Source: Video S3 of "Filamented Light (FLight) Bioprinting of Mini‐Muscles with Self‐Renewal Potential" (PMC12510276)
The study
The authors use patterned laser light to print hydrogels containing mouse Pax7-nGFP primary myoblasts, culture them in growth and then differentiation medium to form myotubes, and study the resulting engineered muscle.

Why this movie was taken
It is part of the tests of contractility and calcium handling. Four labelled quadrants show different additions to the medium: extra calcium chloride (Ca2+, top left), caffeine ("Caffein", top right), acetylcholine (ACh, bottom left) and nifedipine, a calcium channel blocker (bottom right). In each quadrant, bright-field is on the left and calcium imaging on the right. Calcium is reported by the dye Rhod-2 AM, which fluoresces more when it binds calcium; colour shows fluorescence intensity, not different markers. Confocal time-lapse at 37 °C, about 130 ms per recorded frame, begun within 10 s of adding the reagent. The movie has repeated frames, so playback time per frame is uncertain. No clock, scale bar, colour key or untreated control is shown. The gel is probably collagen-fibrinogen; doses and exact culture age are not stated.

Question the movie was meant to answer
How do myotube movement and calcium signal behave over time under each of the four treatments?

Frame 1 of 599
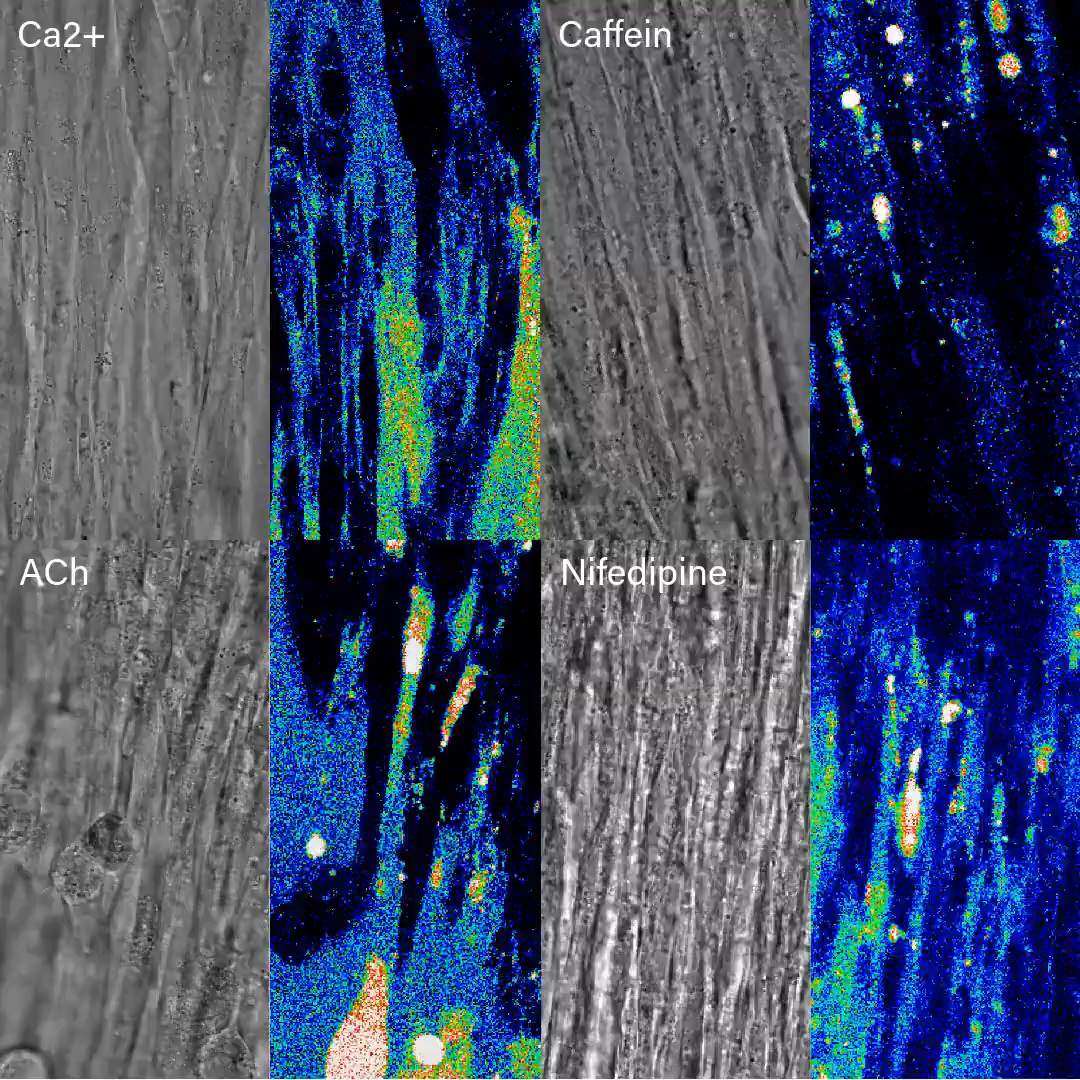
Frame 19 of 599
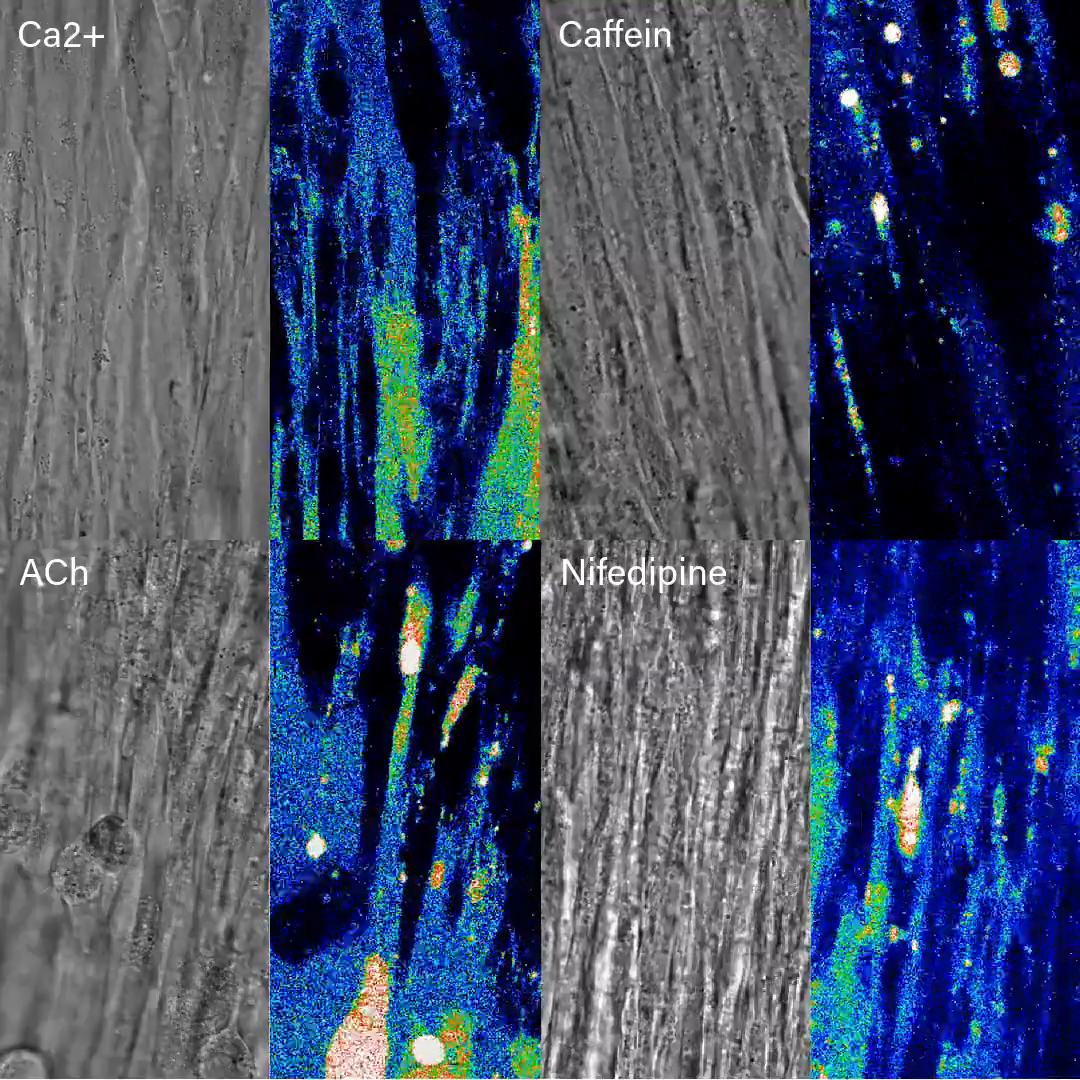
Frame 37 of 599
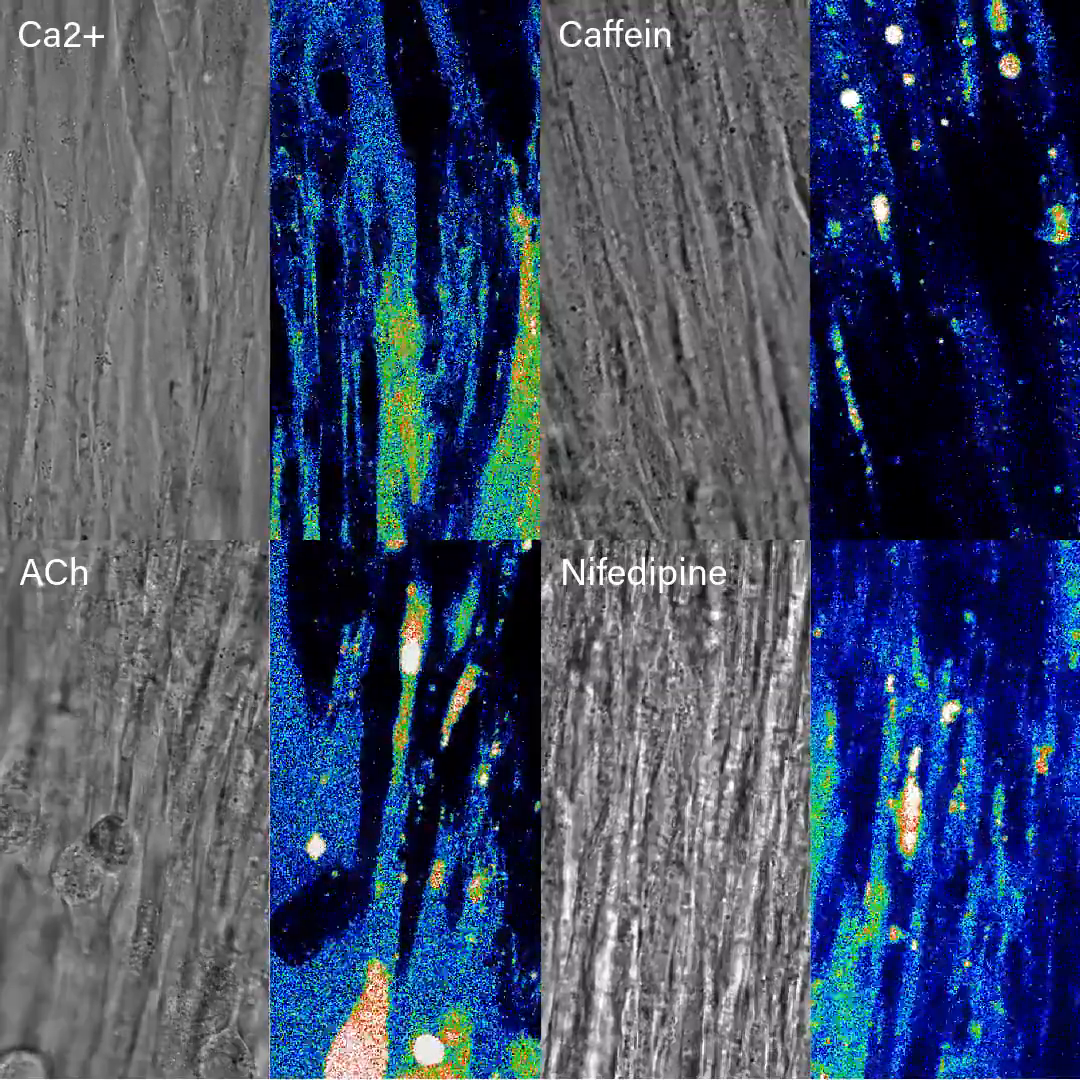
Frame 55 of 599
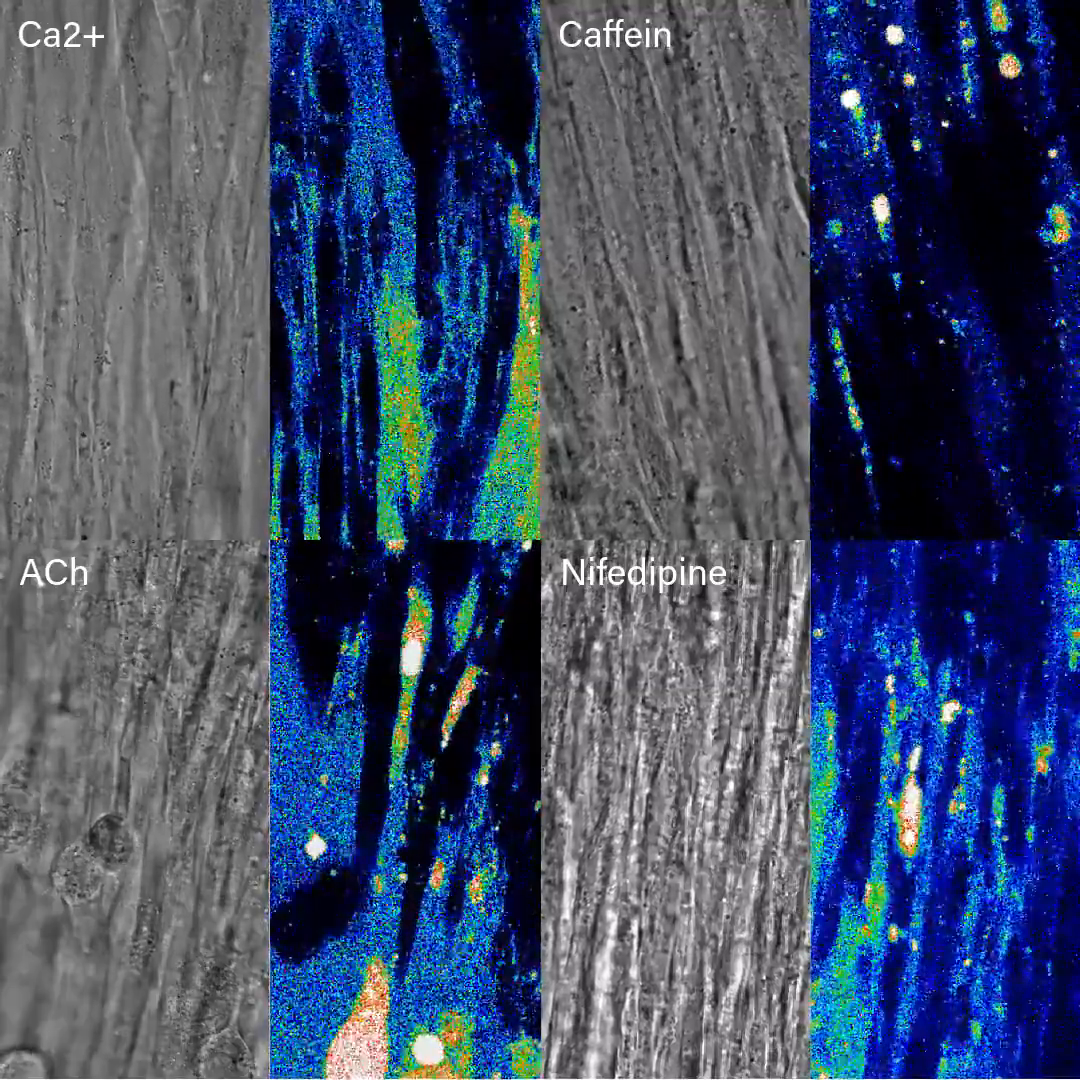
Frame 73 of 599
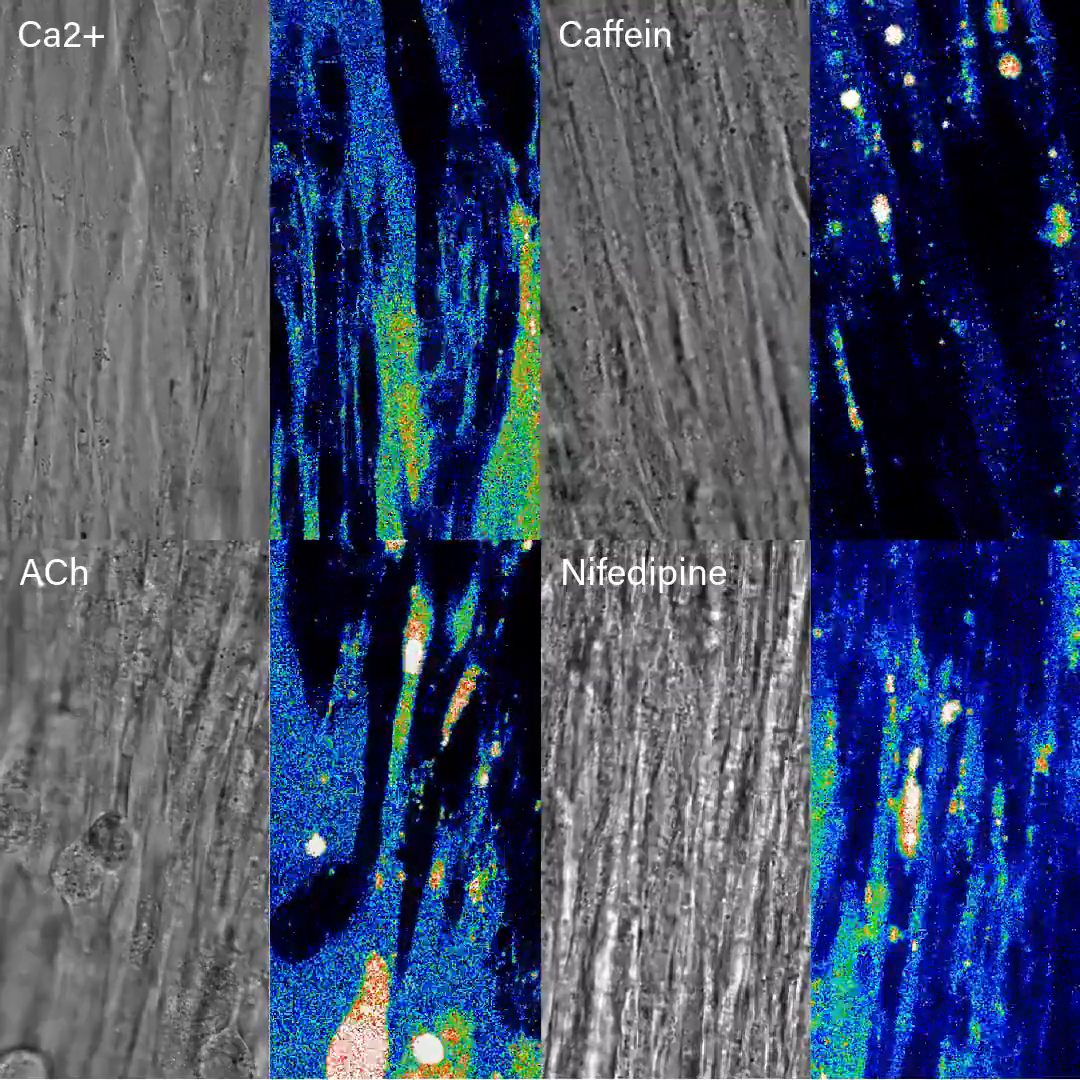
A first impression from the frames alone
A slow bulge repeatedly travels one way along a Rhod-2-dark strip, about every 2.5 s. Seen: the strip widens at its upper part, then its middle, then its lower part, and closes again. It pushes neighbours apart in opposite directions, about eight times and always in the same direction. Late in the kymograph, dark notches in the edge of the broad myotube recur about every 70 frames and step downward, which fits a travelling bulge. Established: an action potential crosses a myotube far faster than this, and a twitch is short, so seconds-long travel is not normal twitch behaviour. Inference: an unlabelled or poorly loaded myotube carries a regenerative store-release wave, perhaps started by one pacemaker site near its upper end. Passive pulling by a cell out of focus is the main alternative. With no untreated control, acetylcholine cannot be credited.

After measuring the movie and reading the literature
Slow one-way bulge along one muscle strip
In one field of lab-grown muscle given a high dose of acetylcholine, a bulge travelled slowly and in the same direction along a single dark, cell-shaped strip in eight of eight events, about one every 2.5 seconds.

Three tests that the mechanism needs cannot be run on this movie: showing that the strip is a cell, recording before acetylcholine, and blocking calcium release. The one available calcium test came out against it: the strip's signal fell slightly as it widened.

What is seen is narrower and firm. In one dark strip of one field, eight of eight events are bulges travelling down the field. After removing repeated frames (161 distinct images), they recur about every 19 images, 2.5 s at the stated frame time, and cross 125 px in about ten images. Width rises to 1.33-1.37 times its resting value. The second event is weaker and fades lower down. The two edges move oppositely in the middle of the strip, but little at its ends.

Bright-field event averages show a similar travelling push. The numerical match is a weak test: 0.77 against a control maximum of 0.73, at an offset chosen for the best fit. Material behind the bulge moves towards it, but a matching pull from ahead is not clear.

A scan for travelling motion flagged windows only in the acetylcholine field, one of four treatments, and none in the spontaneous recording. Synchronous windows were also found in the acetylcholine field. The calcium and caffeine rhythms are too fast for that scan to judge their propagation, and nifedipine gave no coherent motion. It therefore supports the absence of this slow wave elsewhere, not an acetylcholine effect.

The likeliest account is a slow local contraction travelling along a poorly loaded myotube, because a shortening region thickens and pushes its neighbours aside. A contracting cell above, below or beside the strip remains a real alternative. Calcium release, slow electrical spread and mechanical coupling are not separated. A start at the strip's upper end is not established, since its neighbour already moves at the top of the analysed field. Other structures change at 3.3 s or longer, so one common driver is unlikely.

Figure 4e plots slow contraction in 5 mM acetylcholine every 3.8 s or so, with a plateau and rising calcium; I found no travelling wave in the text, Methods or supplement passages read. The nearest opened mechanistic paper, PMC5350183, concerns store-dependent calcium release in injected rat fibres. What remains new is the one-way travel in this single strip. The search was narrow, and one key paper could not be opened. A membrane label, a better calcium sensor and a recording before and after acetylcholine would decide it.

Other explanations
1) A contracting cell above, below or beside the strip pushes it passively (about 25%). For: no z-stack; asymmetric top and bottom rows; other slowly moving structures nearby; one-sided axial motion. Against: opposite motion of both edges mid-strip, constant amplitude. It would still be a slow travelling contraction, in another cell. 2) Fluid or gel displaced along a gap (about 4%). For: strip is dark and has no marker. Against: regular 33-37% widening. 3) Drift, codec or scan artefact (about 1%). Against: persists in distinct images, local, opposite edge motion, seen in both halves. Within the contraction account: slow electrical spread or serial mechanical activation instead of store release (about 30%, inside the 70%); nothing measured separates these. Independent of mechanism: ACh may not be the cause, since there is no recording before it and only one field. The dark oval (24-27 frames, about 3.3 s) and lower bright cone (27-42 frames) change at other rhythms, which speaks against one tissue-wide driver, though these are fixed-box brightness traces.

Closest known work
Nearest opened: PMC12510276 (source), which plots slow ACh contraction with a plateau. Left as new: that in one strip the motion travels one way, 8 of 8 times. Nearest opened for mechanism: PMC5350183: calcium injected into rat fibres in vivo causes store-dependent calcium rise and shortening, and it cites Cully et al. 2014 for propagated store release in rodent skinned fibres. Same: proposed release mechanism. Different: adult fibres, injection, no ACh, no repeated one-way bulge. PMC4192700 (Cully 2014): attempted, not available. Not opened: PMC5593883 (optogenetic activation giving global calcium transients in C2C12), PMC4802540 (ACh and caffeine on C2C12, autophagy). From memory, not tested: slow calcium waves in developing myotubes (Flucher and Andrews); not returned by search.

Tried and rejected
Repeated frames: removed, pattern stays. Travelling-versus-synchronous scan (coherence >0.5; lag of at least 4 frames over 126 px): ACh 40 calcium and 28 bright-field windows; Ca2+, caffeine and nifedipine 0. Synchronous windows: Ca2+ 75/254, caffeine 4/242, ACh 41/58, nifedipine 0/0 (calcium/bright-field). So synchronous motion was as common as travelling motion in the ACh field itself. Windows overlap and were not mapped to separate cells; only the top six were listed, so 40 and 28 are not counts of events. Nifedipine is uninformative; caffeine calcium is weak. Ca2+ and caffeine rhythms (0.35, 0.42 cycles per frame) are too fast for lags of several frames to be meaningful: the scan excludes a slow wave at the ACh rhythm, not fast propagation. Video 2 scan: 0 travelling, but 402 images were kept from a file decoded every fourth frame and its timing was not calibrated. Strip calcium rise: not found. Puncta tracks: too noisy to settle axial convergence. Lost outputs of checks were redone. Not run: Videos 1 and 6.

